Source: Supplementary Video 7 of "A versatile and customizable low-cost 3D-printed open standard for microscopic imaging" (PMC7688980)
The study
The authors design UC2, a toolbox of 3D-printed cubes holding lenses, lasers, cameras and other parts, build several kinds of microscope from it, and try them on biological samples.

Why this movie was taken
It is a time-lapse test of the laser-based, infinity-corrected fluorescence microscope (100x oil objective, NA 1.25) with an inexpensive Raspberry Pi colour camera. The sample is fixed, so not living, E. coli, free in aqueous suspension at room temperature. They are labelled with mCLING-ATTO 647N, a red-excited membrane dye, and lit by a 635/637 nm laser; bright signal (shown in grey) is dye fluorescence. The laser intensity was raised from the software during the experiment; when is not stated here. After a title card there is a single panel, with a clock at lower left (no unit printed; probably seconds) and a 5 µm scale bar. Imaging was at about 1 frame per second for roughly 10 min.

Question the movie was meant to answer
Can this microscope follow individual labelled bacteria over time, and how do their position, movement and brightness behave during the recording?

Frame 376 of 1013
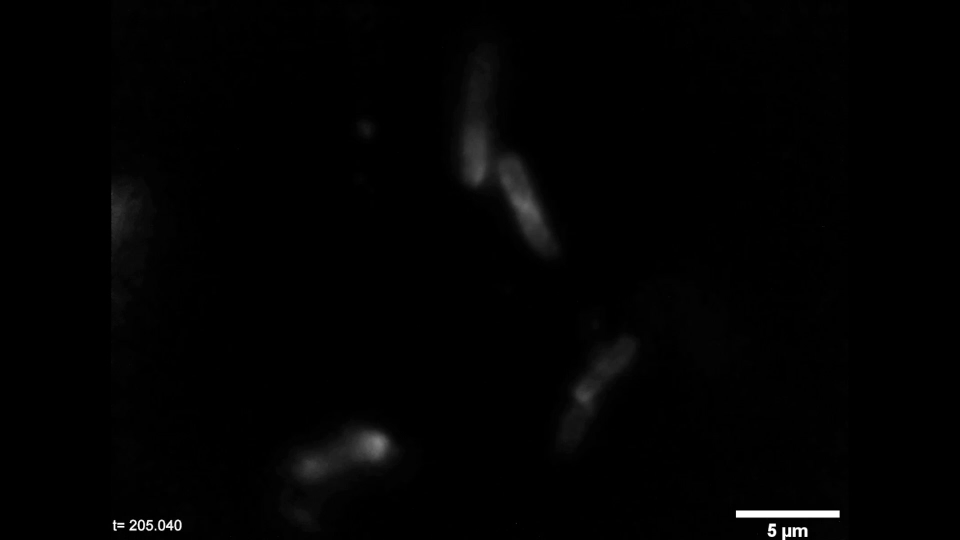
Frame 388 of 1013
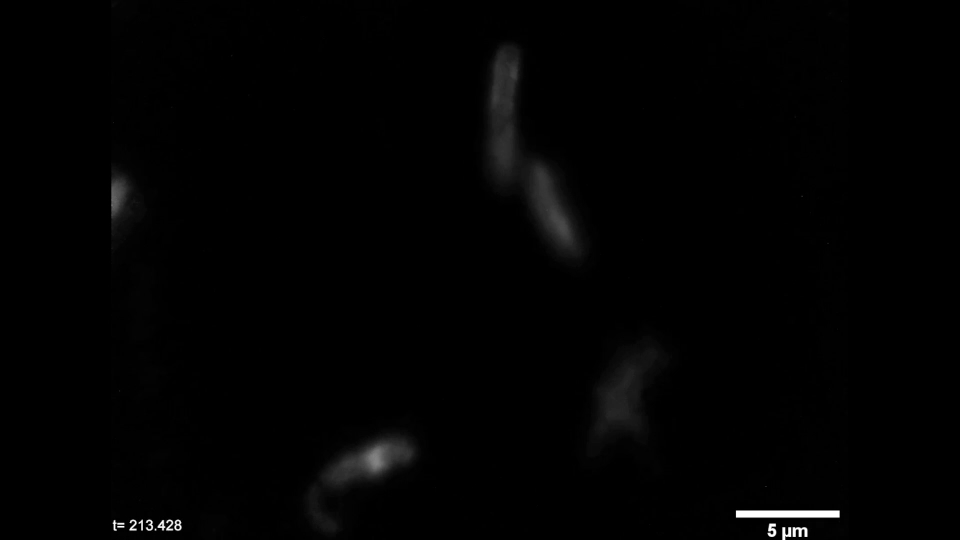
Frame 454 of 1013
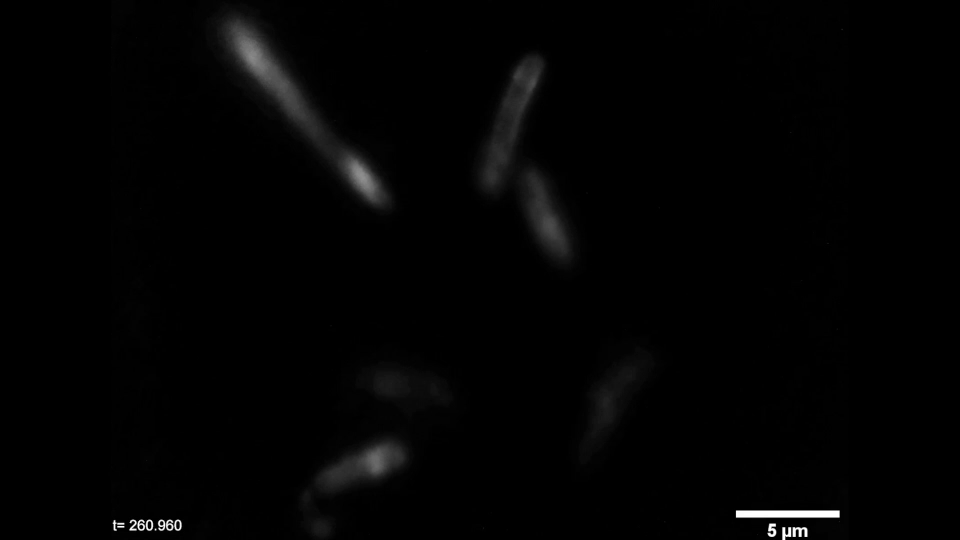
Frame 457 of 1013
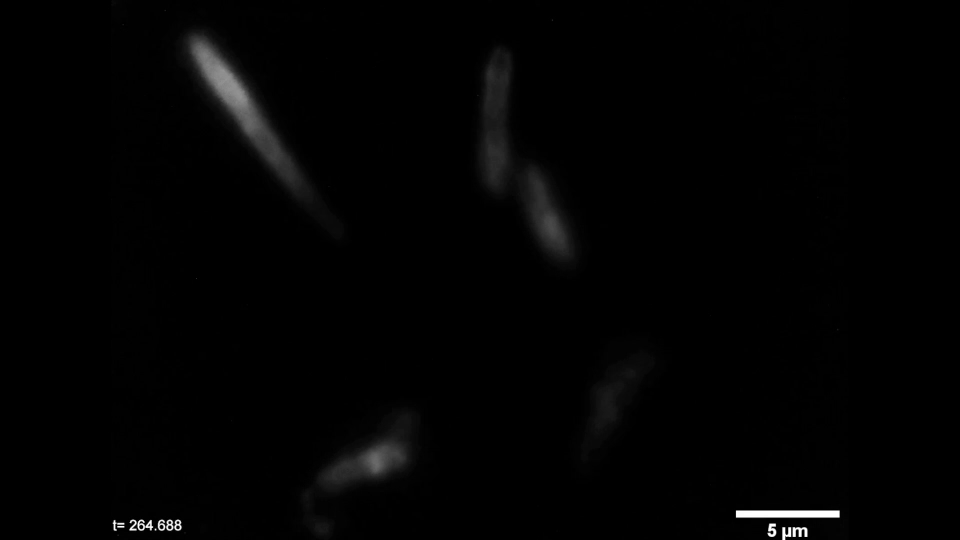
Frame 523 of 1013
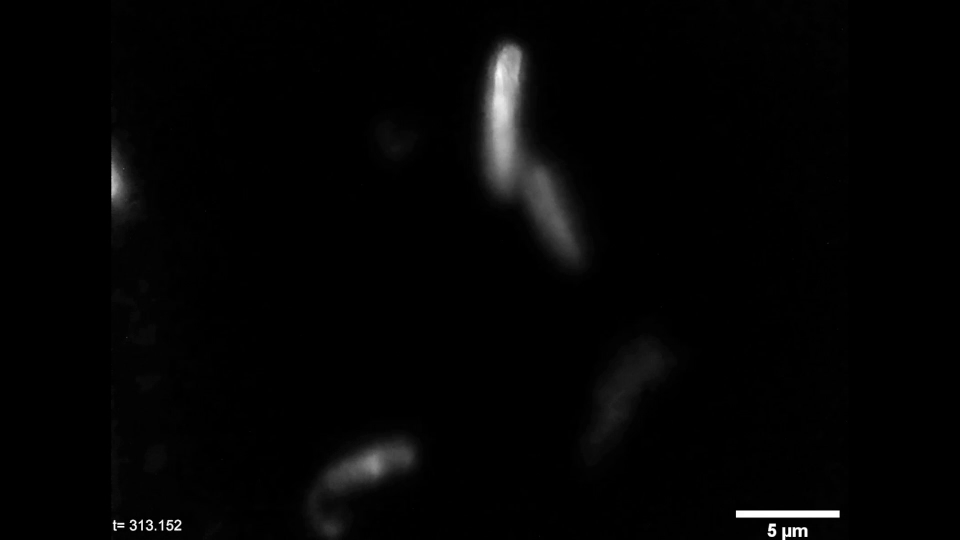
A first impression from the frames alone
A dead rod stays hinged at one pole for over 500 clock units, and its wandering looks intermittent. Seen: the lower pole stays nearly fixed while the free end ranges from about 6° on one side of upright to about 31° on the other. Quiet spells (about t = 264-350) alternate with wide swings (t = 350-363 and 648-655). Known: fixed cells have no motor, so the swings must come from Brownian torque or flow. Inference: the hinge may switch between tighter and looser states, for example as a second contact makes and breaks. The free end often blurs, so the rod also tilts out of the focal plane, and tilt could mimic changes in hinge stiffness.

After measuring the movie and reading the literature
Swinging dead bacterium repeatedly locks still, then frees
One dead E. coli rod, anchored near one end, swings about as random thermal motion would allow, but three times in nine minutes it locks still for about 20 to 70 seconds and then swings again; what locks it was not seen.

What could not be tested comes first: this is one rod with three events, and the thing that locks it was not seen.

The upper rod in Supplementary Video 7 is a dead, fixed E. coli about 7 um long, held near one end. The first reader said its swinging looks intermittent. I tracked its angle in 369 frames. It swings between about -9 and +28 degrees, and three times it stops: t = 272-335, 419-437 and 574-623. The same three stops appear under all 15 detection settings tried; looser settings add weak, short ones. While stopped, its jitter is close to that of three stuck neighbours, though slightly above it in two stops.

A single elastic hinge cannot do this: the longest quiet run in 1000 simulations was 11 samples, against 44 observed. Nor can a fixed preferred angle: when observed steps were resampled according to current angle, none of 800 runs reached 44. Frame repetition is excluded by the advancing clock and bleaching.

The rod does not hinge at its pole. The still point lies 1.2-1.5 um inside it. For the last two stops that point is the same in free and locked states; for the first, defocus leaves this open.

In 3 of 3 stops the tilt quietens together with the swing. In 2 of 3 the two ends stay at different focus, so simple settling onto the glass fits only the third. My best reading, inferred, is an added reversible constraint, perhaps near the base: a tether to glass, debris or the neighbour. A test for neighbour contact gave no consistent result, and this camera's resolution is 1.13 um by the authors' measure.

Several results do not favour random tethers. The three locked angles lie within 3 degrees (6% by chance), hinting at one site. A passing cell, a refocus and a laser step fall near some transitions, although another laser step inside the first stop changed nothing. Swings did not follow passing cells, a weak flow test. Their size matches my estimate for thermal rotation if the clock is in seconds.

The authors mention Brownian motion, adhesion and bleaching; Fig. 3, Supp. Fig. 15 and the resolution table show no such analysis. The nearest opened paper, PMC5491521, shows cocci on several detaching and re-attaching tethers. What remains new is one large-angle rod with long, resolved locked spells. Replicates with 3D tracking on bare and coated glass are needed.

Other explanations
1. One constant hinge, or a fixed preferred angle, quiet by chance (<1%): against, OU and Markov nulls.

2. Repeated frames or codec hold (<2%): against, clock advances; dye bleaches through arrest 3 (brightness about 120 to 53, t=573-625); free cells move 0.73 um rms per sampled step in arrest 1 (19 steps). No free-cell steps were measurable in arrest 2, only 7 in arrest 3.

3. Flow bursts drive the swings (about 5%): no correlation of angle steps with passing-cell steps (r=-0.01 size, 0.01 sign, 128 steps). Weak test, as cells lie at other depths.

4. Free end lies down and sticks to the glass (about 15% for all arrests): fits arrest 3; the two-level focus in arrests 1 and 2 is against, but focus is a poor height gauge and the rod is curved.

5. Contact with the neighbour's pole (about 25%, a form of the best explanation). For: one-sided range (-7 to +28). Tested at matched angle: pole-to-pole distance 1.89 vs 1.93, 1.58 vs 1.55/1.61, 1.64 vs 1.61/1.76 um, no consistent approach; gap brightness ratio 0.53 vs 0.34 (n=6), 0.36 vs 0.44/0.32, 0.45 vs 0.32/0.63, no consistent filling. Inconclusive: the authors give 1.13 um resolution for this camera.

6. Handling or passing cells as triggers (about 10% for some transitions): arrest 1 ends during refocusing (t=336-345); arrest 2 follows a cell passing over at t=402-410; arrest 3 begins about 10 units after a laser step at t=555-556. Against a common cause: the t=313 laser step lies within arrest 1 without freeing the rod.

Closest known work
PMC5491521 (opened) is nearest: cocci adhering to glass through multiple reversible tethers that detach and re-attach, giving confined Brownian motion, with preferential re-attachment sites. Same: passive confined motion and the proposed multi-tether mechanism. Different: coccal strains, translational amplitudes mostly <250 nm, residence milliseconds to seconds. Left as new: one fixed rod showing large-angle swings with three resolved locked spells of tens of units.

PMC4256016 (abstract only): yielding E. coli tethers under flow.
PMC13028879 (abstract only): Brownian vibration of adhering bacteria under shear.
E. coli as patchy colloids is recalled from memory; not found by search and the id tried was not in the open collection, so a lead only. It could well contain this behaviour.

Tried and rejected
Capsule-model fit gave no output, probably over the time limit; first centreline run crashed on an indexing bug; fixed in a check. Hinge exactly at the pole: rejected. Static angular trap: rejected by the Markov null. Neighbour-pole contact: tested, inconclusive. Landing as the common cause: fits 1 of 3. Laser steps as common trigger: inconsistent. Flow correlation: none found, weak test. Control-rod tracks jump when cells pass or focus changes, so medians and difference-based noise were used. Not possible here: 3D height, true hinge stiffness below tracking noise, replicates.

